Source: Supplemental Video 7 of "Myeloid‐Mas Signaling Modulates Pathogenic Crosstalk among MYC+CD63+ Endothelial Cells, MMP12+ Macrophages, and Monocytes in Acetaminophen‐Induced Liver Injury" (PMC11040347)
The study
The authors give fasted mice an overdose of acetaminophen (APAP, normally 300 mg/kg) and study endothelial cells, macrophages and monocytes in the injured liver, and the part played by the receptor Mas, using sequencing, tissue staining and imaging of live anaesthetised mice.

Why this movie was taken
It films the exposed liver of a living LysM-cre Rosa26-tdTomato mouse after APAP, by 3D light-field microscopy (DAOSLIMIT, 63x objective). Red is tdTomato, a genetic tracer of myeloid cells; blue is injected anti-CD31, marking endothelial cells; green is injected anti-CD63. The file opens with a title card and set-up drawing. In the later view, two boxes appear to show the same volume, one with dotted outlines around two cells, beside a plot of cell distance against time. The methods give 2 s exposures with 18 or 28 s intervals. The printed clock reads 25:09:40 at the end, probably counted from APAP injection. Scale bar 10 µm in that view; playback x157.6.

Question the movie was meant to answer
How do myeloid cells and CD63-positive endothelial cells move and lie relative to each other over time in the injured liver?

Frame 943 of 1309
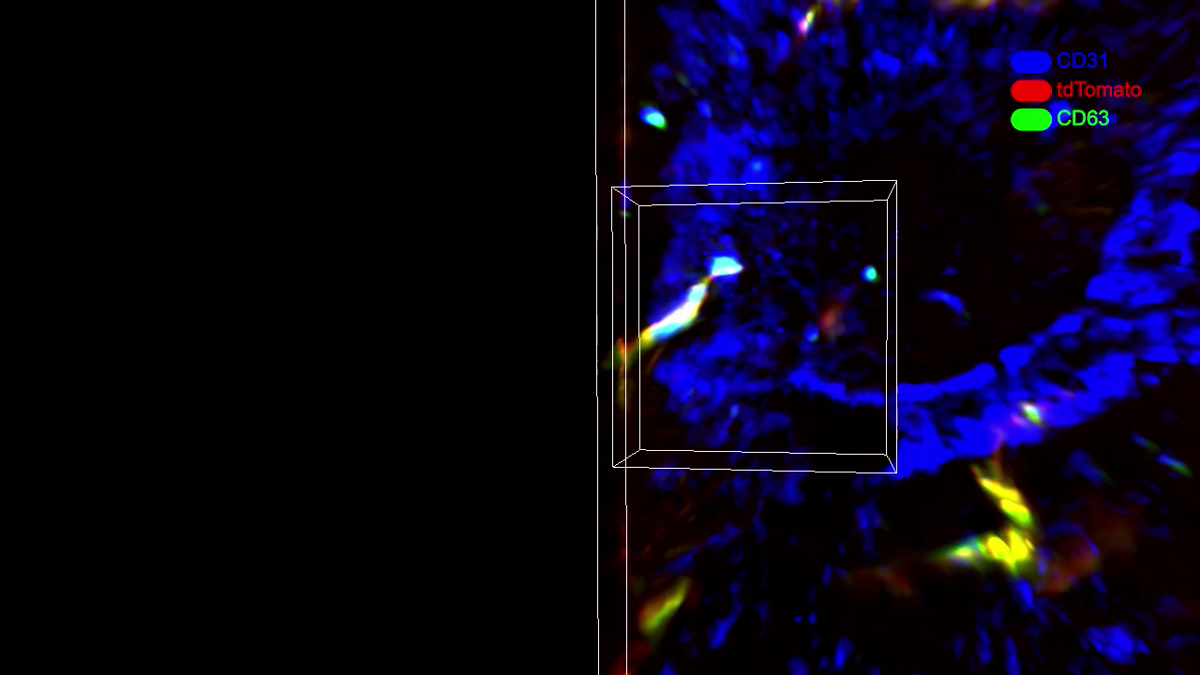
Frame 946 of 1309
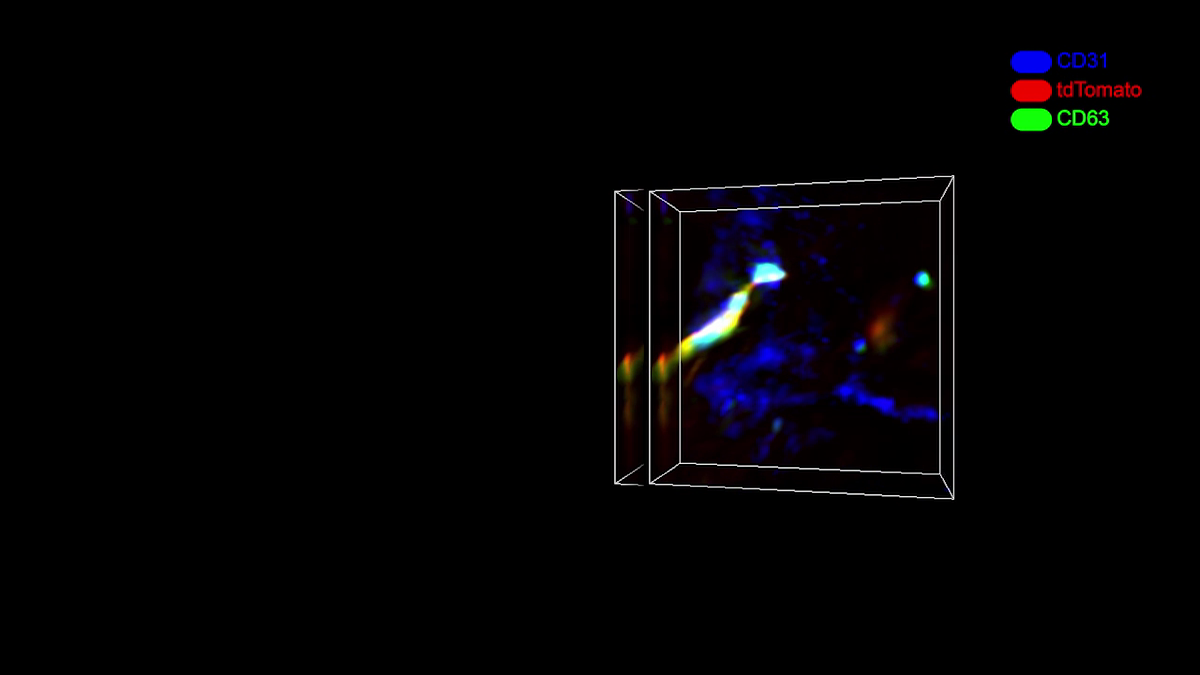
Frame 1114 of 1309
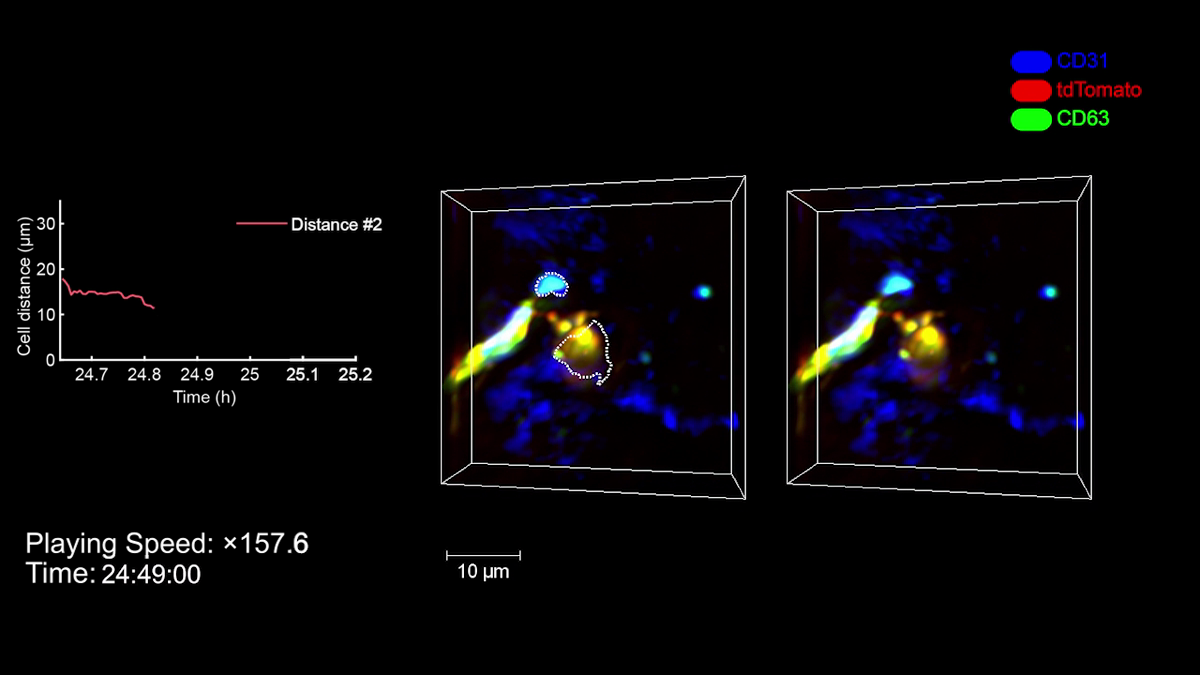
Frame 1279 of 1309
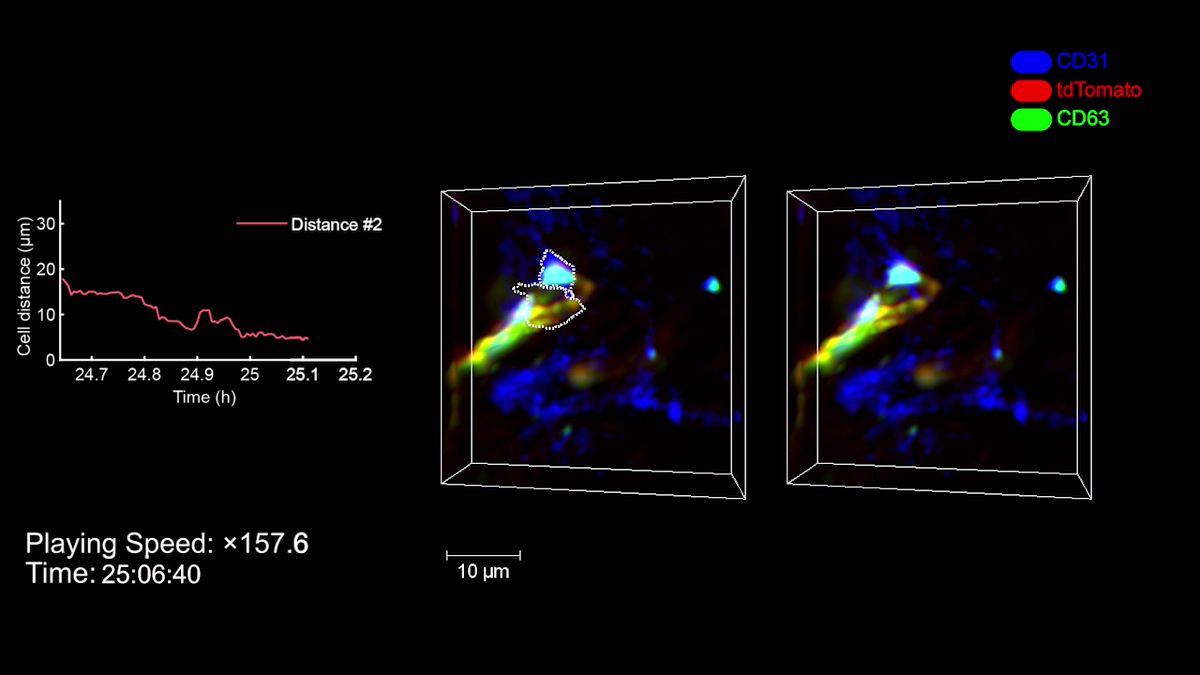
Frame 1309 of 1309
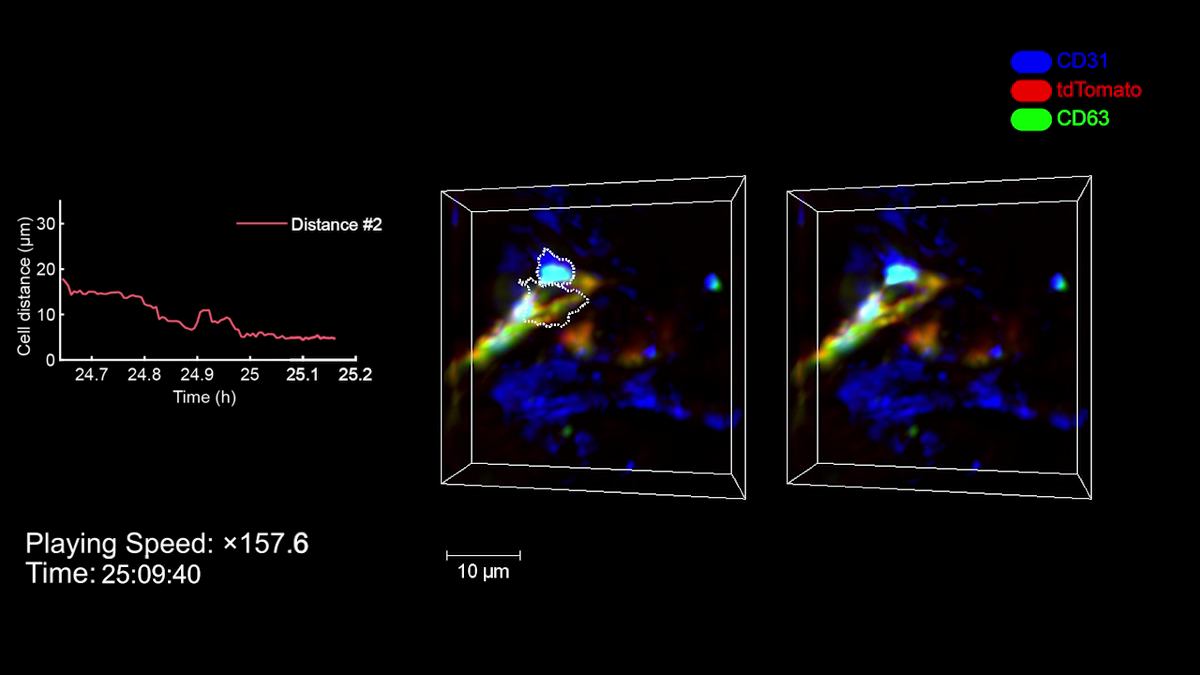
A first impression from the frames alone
The approach in pair #2 may be built from several bodies under one outline. Seen: the outline encloses a faint cell at 24:42 and an almost dark patch at 24:46, while a brighter body forms outside it. It takes in that body by 24:50, only part of it at 24:54, a small lower portion at 24:57, and finally the upper end of the shaft that lay near the tip from the start. Inference: the fall from about 18 to 5 µm may partly record changes of segmentation. This affects the movie's main claim of a cell approaching and staying.

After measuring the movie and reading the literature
A tracking outline skips between bright immune-cell parts
In one film of a drug-injured mouse liver, the outline of a single 'approaching' immune cell first misses most of the bright material near its target and then shifts onto it, so much of the plotted 18-to-5 µm approach reflects what was outlined, although whether the parts are one cell or several cannot be told.

First, what failed. The claim that several cells share the outline needs a gap between the early dim patch and the bright body near the tip. None was found: in 13 of 13 frames measured from 24:44 to 24:48 the faintest link is about as bright as the patch itself, well above background. One stretched cell, its dim rear outlined first, is not excluded. Blind segmentation of raw volumes could not be run.

What stands is narrower: for this one pair, the outline does not follow a stable amount of material, and the curve follows the outline. Subtracting the unmarked copy of the view recovers the outline; its projected distance to the CD63-bright tip matches the plotted curve (r = 0.98, 63 frames). In 5 of 5 sampled frames at 24:45-24:46 a bright myeloid body lies about 8 µm from the tip, essentially outside the outline, while the plot reads about 14 µm. Over the next minutes that body stays at 8.5-8.8 µm, yet the plot drops to 8.6 as the outline moves onto it. The later rise to 11 µm coincides with the outline passing between lobes of the body. At 24:59 the outline grows about sixfold in one step and afterwards includes some of the shaft present from the start, 19-33% of its area. Of 13 large curve steps, 10 fall at switch-like outline changes, though true movement also lowers overlap.

A smaller approach looks real: the body draws in toward the shaft, from about 8.6 to 5.8 µm by 25:03. Its later position is uncertain (7.2, then 4.0 µm) because the tip had to be masked. The first reader's view that the outline ends on the shaft is only partly right; most of it is the retracted body.

The paper does not report this in the passages read. Figure 6B outlines the shaft separately as a Kupffer cell, whereas the movie's outline crosses it. Its last panel falls after the curve ends and includes a new arrival. In pair #1, figure and movie outline different bodies about a minute apart. Neither Video S5 (9 of 156 outlines) nor S6 (by eye) shows a clear repeat.

Merging and switching of same-coloured cells, and loss of parts of a flexible cell, are listed tracking errors (PMC6049032). This is an analysis artefact affecting one illustrative curve. Thresholding as its cause is inferred. It does not bear on the paper's sequencing or tissue data, and the cell's type (monocyte, neutrophil or Kupffer-cell process) is untested.

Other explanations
A) One flexible cell whose dim rear was outlined before its bright front (about 40%). For: continuous signal at the patch's own brightness, 13 of 13 frames. Against: light-field blur could fill a gap, and the patch holds only 1-3% of off-shaft signal at 1066-1084. If A is true the 14 µm reading is still misleading: the bright part of that cell was already at 8 µm.
B) Real approach of one well-segmented cell, curve correct (about 7%). Against: items 2-5 above.
C) The near body is a process put out by the shaft, labelled Kupffer cell in Figure 6B (about 25%; compatible with the main explanation). For: red bridge at 1114-1144, later drawn back. Against: first seen as a dim, separate-looking patch at 1066-1075. Untested: no lineage or F4/80 marker in this movie.
D) Depth: patch and body at different z (about 10%). The 0.98 match of projected and authors' distances leaves little for depth in the outline's path, but does not give the z of the near body.
E) Rendering fault (under 3%): repeated frames are isolated holds, and the full-field view shows matching bodies at matching clock times.

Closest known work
PMC6049032 (Leukocyte Tracking Database; opened). Its Table 1 lists contact of same-coloured cells: 'Cells merged in a single object. Track interrupted or switched', and plasticity: parts of a cell not detected or given to other cells. Same: both failure types. Differs: 2-photon benchmark, not this dataset. Left as new: only that this published curve is affected. PMC11040347 (source; opened in passages) reports the curve as monocyte to CD63+ EC distance. PMC12759063 (Immunemap; not opened, abstract only): curated tracks. No re-examination of this curve was found.

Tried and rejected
The claim that the early patch and the near body are separate cells: the link test failed to find a gap, so the first draft was narrowed. The claim that S5 repeats the effect: only 9 of 156 outlines, so dropped. The same test did keep real lobes joined as a positive control (link 118-143 in frames 1150, 1159, 1168) and fell to 3-8 toward two dark control spots, so it can tell signal from background; no known pair of touching separate cells was available to show it can split them. At 1096 no near body passed the threshold in a check. Late outlines could not be filled automatically, so convex hulls were used. A wrong scale in a check (4.6 px/µm) was corrected in a check. No valid all-frame correlation was obtained (a check gave nan). Raw volumes, blind 3D segmentation and cell-type markers could not be tested.

